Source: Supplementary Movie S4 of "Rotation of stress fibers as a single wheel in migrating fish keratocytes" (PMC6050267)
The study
The authors culture keratocytes, the wound-healing skin cells that crawl out from fish scales (Central American cichlid, Theraps nicaraguense), and film the actin cytoskeleton to ask what the stress fibers do during crawling. In these cells a crescent-shaped lamellipodium lies in front and a spindle-shaped cell body behind; thick actomyosin stress fibers lie in the cell body, almost perpendicular to the migration direction.

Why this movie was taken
It is the fast-migrating example of a pair of cells chosen for different migration speeds, with no drug treatment described. It shows the actin cytoskeleton at the ventral surface (the side facing the substratum) of one live cell, in a single grayscale panel. The text indicates that F-actin was labelled by loading fluorescent Alexa phalloidin into live cells and imaged by confocal microscopy. Images for the related analysis were taken at 2-s intervals; the movie plays 30 times faster than real time. No clock or scale bar is visible in the frames supplied.

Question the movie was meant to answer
How do the stress fibers at the ventral surface move, relative to the substratum and to the cell rear, as the cell migrates?

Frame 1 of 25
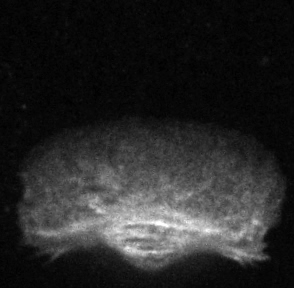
This fish keratocyte is a single skin cell polarised for crawling, with its broad, convex lamellipodium in front and its cell body bulging from the middle of the rear. In keratocytes generally, actin polymerises against the front membrane, adhesions pass traction to the substratum, and myosin II contracts the actin network at the back and sides, helping to detach the rear.

Phalloidin marks F-actin, which is sparse-looking at the leading margin and increases toward the body. The dim front need not mean little actin: phalloidin loaded earlier stays mostly on older filaments, so freshly polymerised ones are probably under-labelled. At the transition to the body, actin is bundled into stress fibers that run from side to side, nearly perpendicular to the expected direction of travel. Several gently curved fibers are stacked across the body with darker gaps between them, and bundles extend toward the two rear corners, where they splay into pointed tips, probably adhesion sites under tension. The concave rear edges beside the body fit that pull.

The experiment asks whether these ventral fibers stay fixed to the substratum while the cell passes over them, or travel forward with it. One frame shows an organised, migration-ready cell, but not yet movement, myosin activity or fiber turnover.

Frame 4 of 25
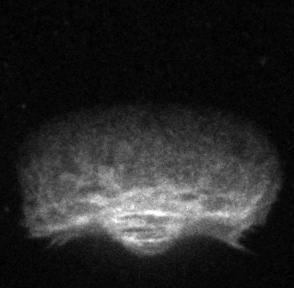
The keratocyte is now crawling: it protrudes in front and retracts behind by similar amounts, so it advances with little change in shape while debris on the substratum stays put. Phalloidin-labelled patches in the lamellipodium barely move even as the leading margin extends beyond them. This fits a front network gripping the substratum while new actin polymerises ahead of it.

The stress fibers in the body behave differently. They slip forward over the substratum, but at only about three-quarters of the rear edge's pace, so the rear gains on them. The rearmost fiber travels slightly farther than the prominent one ahead, so their spacing is nearly but not quite kept; they behave as loosely linked neighbours, not as a rigid block.

In front of the stack, a dark gap opens within the diffuse actin, possibly as filaments gather into new bundles. One rear corner collapses from splayed tips into a single thin retraction fiber, probably because contractile pull has peeled off adhesions there; the opposite corner also retracts, keeping its several tips.

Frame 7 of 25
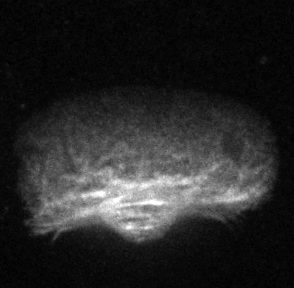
The cell keeps crawling, but its two rear corners now release unequally. One withdraws its retraction fiber forward and inward until only short, faint tips remain, so the adhesions there have probably let go. The opposite corner hardly moves and keeps several actin tips, presumably still attached. The lateral bundles follow: those on the released side swing forward well ahead of those on the held side, tilting the array and perhaps biasing the cell to turn.

In the body, the rearmost stress fiber now advances as fast as the rear edge, while the prominent fiber ahead of it covers about a fifth less ground. Spacing within the stack therefore compresses from the back, and the rear keeps gaining on the more forward fibers. Shortening between fibers, possibly by myosin, could cause this.

Ahead of the stack, the actin band sharpens as it moves forward toward nearly stationary lamellipodial patches. The advancing fiber system may be gathering older front network into bundles.

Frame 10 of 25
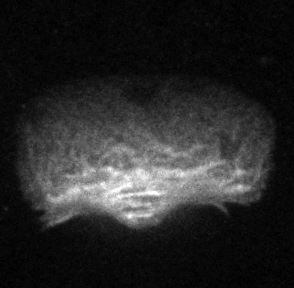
Both rear corners now release, and the side that lagged catches up. Its splayed tips pull inward and forward and merge into one tapered bundle, so adhesions there are probably peeling off under contractile load. The faint tips on the opposite side gather into a single hooked retraction fiber. With retraction more even, the turning bias suggested earlier has not developed.

The body's stress fibers keep slipping forward over the substratum. The prominent fiber covers only about two-thirds of the rear edge's advance, while the rearmost fiber covers most of it, so the rear closes on the whole stack and the spacing between these two fibers shrinks by about a tenth. A dark slit opens ahead of the prominent fiber, separating it from a neighbouring bundle.

Irregular actin arcs sharpen in the rear lamellipodium while staying nearly fixed or drifting slightly rearward. The advancing fibers approach them, supporting but not proving recruitment of older network into the stack. A dim patch develops behind the central leading edge, possibly from sparser or less-labelled actin, yet the edge still advances.

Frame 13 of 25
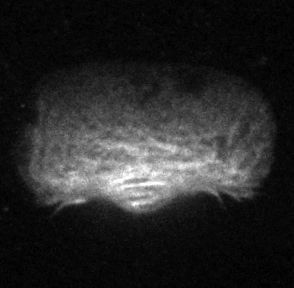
The cell keeps advancing front and rear together, while its actin moves at graded speeds over the substratum. The rearmost stress fiber nearly keeps pace with the cell, the prominent fiber ahead covers about two-thirds to three-quarters of the advance, and arcs farther forward only creep. The rearmost fiber gains on the prominent one somewhat more than the rear edge gains on it, so compression is spread through the stack and is not confined to the very back.

Ahead of the stack, the arched lamellipodial actin flattens into transverse strands and starts to creep forward as the fibers close in, whereas the network nearer the leading edge still drifts slightly rearward. The zone where actin is pulled forward has probably reached these arcs, with contraction realigning older network into bundles; fusion with the stack is not yet visible.

The corner that had tapered now thins into a curved retraction fiber, with a dense bundle along the rear margin, presumably a tense cable between remaining adhesions. Denser actin on that flank draws inward into a faint bundle running front to back, with a dim fringe outside it; the opposite flank holds its position. The central dim patch stays where it was on the substratum and begins to fill in, while a darker one opens to one side of it, so such patches come and go locally.

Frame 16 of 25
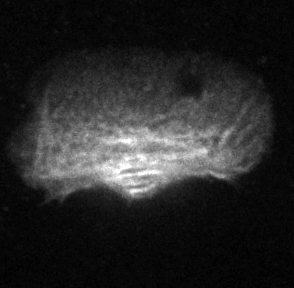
The moving stress-fiber stack is now drawing in actin from ahead. A transverse strand in front of the prominent fiber travels forward almost as fast as that fiber. The next strand toward the lamellipodium, an arc that earlier stayed fixed to the substratum, now moves forward at a bit over half the stack's pace, while network just ahead of it still stands still or drifts rearward. This supports the recruitment idea: older network probably becomes coupled to the contractile array and is then accelerated along with it, though the strands have not fused. The prominent fiber itself moves faster than before, and the rearmost fiber and rear edge still gain on it.

One rear corner releases fastest: its hooked retraction fiber flattens into the rear margin and its splayed tips collapse into one short bundle, probably as adhesions detach. The opposite corner lags, keeping several tips, while its dense marginal bundle fades, perhaps as tension drops. On that lagging flank the faint fringe spreads outward beyond the front-to-back bundle, which looks like new lateral protrusion. Oblique bundles lengthen on the faster-releasing flank, perhaps aligned by tension there.

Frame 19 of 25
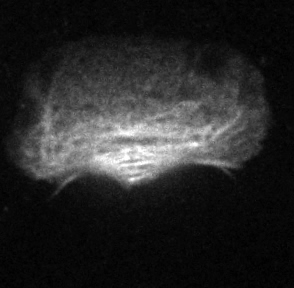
On one flank the stress-fiber array now draws in from the side as well as moving forward. The bright outer end of a long transverse bundle shifts toward the midline by about two-thirds of the front's advance, and oblique bundles there swing toward transverse, fitting actomyosin shortening. On the opposite flank the front-to-back bundle hardly moves inward but grows brighter, while dim actin spreads farther outward beyond it, so that side is building a bundle and protruding more than it is contracting.

The prominent body fiber and the strand ahead advance together over the substratum, supporting mechanical coupling, while the recruited strand farther forward lags. The rearmost fiber and the rear edge gain steadily on the prominent one, so the whole array compresses. A lamellipodial arc sharpens while slipping slightly rearward, closing its gap with the advancing stack, perhaps as contraction pulls on weakly anchored network.

The lagging corner peels up, leaving one curved retraction fiber whose tip barely moves, so some adhesion persists; the opposite corner stretches a marginal bundle with a short retraction fiber. The dim patch that had opened off the midline fills in as another appears nearer the leading edge, suggesting turnover or relabelling rather than one fixed defect.

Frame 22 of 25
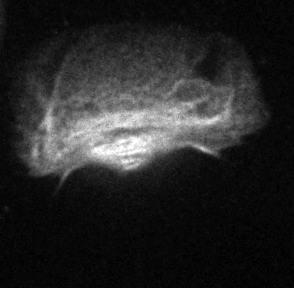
The actomyosin array now reorganises most on the flank whose corner is releasing fastest. Its oblique bundles fade or swing toward transverse, leaving one curved bundle that joins the strand ahead of the main stack. The rear margin behind it withdraws, and its marginal cable shortens inward and forward, probably as adhesions yield to contraction. The opposite retraction fiber shortens from the cell end while its tip barely moves, so that anchor still holds. Ahead of that anchor, the front-to-back bundle brightens further and dim actin fans out beyond it, extending the lateral protrusion.

The prominent fiber speeds up as the rear approaches and now lags the cell only a little, while the recruited strand well ahead of it moves more slowly. Forward slip is therefore still graded, fastest at the rear, and a fiber gains speed as it comes to lie farther back in the cell. The bright bundle end seen earlier quickly disappears, so it offers no evidence of sustained inward sliding.

The lamellipodial arc stays fixed to the substratum as the stack approaches, so its rearward slip has not continued. A second arc appears ahead of it, perhaps network bundling before recruitment. The forward dim patch deepens and drifts slightly rearward as the edge moves away from it, consistent with sparse or under-labelled network left in place.

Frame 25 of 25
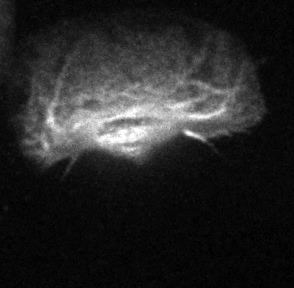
The stress-fiber stack keeps advancing over the substratum, and the rearmost fibers move fastest, packing against the prominent one until they can no longer be told apart. At the midline the rear edge no longer gains: a dim bulge of cell body trails behind the last fiber.

Ahead of the stack, the rear lamellipodial arc barely moves but brightens and straightens, and its inner end now runs into the advancing strand. This again fits recruitment of older network, though the curved flank bundle travels less than the central fibers and remains separate.

The retraction fiber whose anchor held now slips forward and inward, then fades, so that adhesion has probably yielded. On the opposite flank the marginal cable advances and brightens, drawing a thin fiber out behind it from a persistent anchor. A second labelled body, probably another cell, enters the field close to the front of the flank with the front-to-back bundle; no response to it can be identified.

The forward dim patch partly fills in almost in place, so it was not simply network left behind; local assembly or relabelling is likely. Overall, these fibers neither stay fixed to the substratum nor ride fully with the cell: they slip forward at roughly three-quarters or more of the cell's pace, so the rear slowly catches up with them.

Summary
This keratocyte couples front protrusion to rear contraction and detachment. Times assume the stated 2-s interval applies between consecutive frames (about 48 s in all).

From 0 to 12 s (frames 1–7), the leading edge extends over nearly stationary lamellipodial actin while the rear withdraws by a similar distance. Splayed tips at the two rear corners collapse unequally, probably as adhesions detach under actomyosin pull. By 24 s (frame 13), both corners have drawn out retraction fibers, and arched actin ahead of the body flattens into transverse strands.

Throughout, the stress fibers in the body slip forward as a loosely linked stack, packing more closely with time. From 24 to 36 s (frames 13–19), a lamellipodial arc that had stayed fixed is set moving toward the stack's pace. From 36 to 48 s (frames 19–25), one flank's oblique bundles reorganise into a curved bundle, a second arc meets the advancing strand, and a long-held retraction fiber slips. Another labelled body, probably a cell, enters beside the opposite flank from frame 21. The cell narrows only slightly. Myosin and adhesions are unlabelled, so their roles here are inferred.

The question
The ventral stress fibers slip forward over the substratum, as fixed debris shows, but more slowly than the cell. From frame 1 to 22 the prominent fiber covers about three-quarters of the rear edge's advance, so it drifts backward within the cell and its distance to the rear edge roughly halves, closing steadily until about frame 19. The rearmost fiber covers nearly nine-tenths. Forward speed is graded: near zero or slightly rearward in the lamellipodium, rising through the stack, and almost the cell's own speed at the rear. A fiber therefore speeds up as the rear catches up with it.

The movie answers the direction of movement clearly but the mechanism only partly. Fiber identity becomes uncertain as bundles merge after frame 22, and one ventral plane cannot separate in-plane compression from fibers rolling upward at the rear. Other work on keratocytes reports that the cell body rotates with its stress fibers, which detach from the substratum at the posterior end (PMC12582641); the trailing bulge and the backward drift are compatible with that but do not show it.

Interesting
First, lamellipodial arcs may feed the stress-fiber stack. One arc stays nearly fixed until about frame 10, creeps by frame 13 and then moves forward with the stack at an increasing share of its speed; another brightens, straightens and meets the advancing strand by frame 25. In other cells, arcs fuse into thick ventral bundles (PMC4714978). Confidence is moderate, because shared motion and contact do not prove incorporation. Photoactivating lamellipodial actin and following it into the fibers, with and without blebbistatin, would test this.

Second, a bundle nearly parallel to the direction of travel builds along one flank, faint at frame 13 and bright by frame 25, while dim actin spreads outside it. It hardly moves inward, so it may mark an internal contractile boundary with new side protrusion beyond it. I am confident of the bundle but not of its function. Imaging myosin, a membrane marker and traction together, then cutting the bundle with a laser, would test it.

Third, dim lamellipodial patches appear one after another, near the flank by frame 7, centrally at frames 8–12, and off the midline from frames 12 and 18. Those after the first stay nearly fixed to the substratum or drift slightly rearward with the network, and fill in fully or partly. They could reflect local actin turnover, delayed phalloidin binding, or membrane lifting out of the focal plane. Confidence in the cause is low. Co-imaging labelled actin monomer, phalloidin and membrane height would separate these.

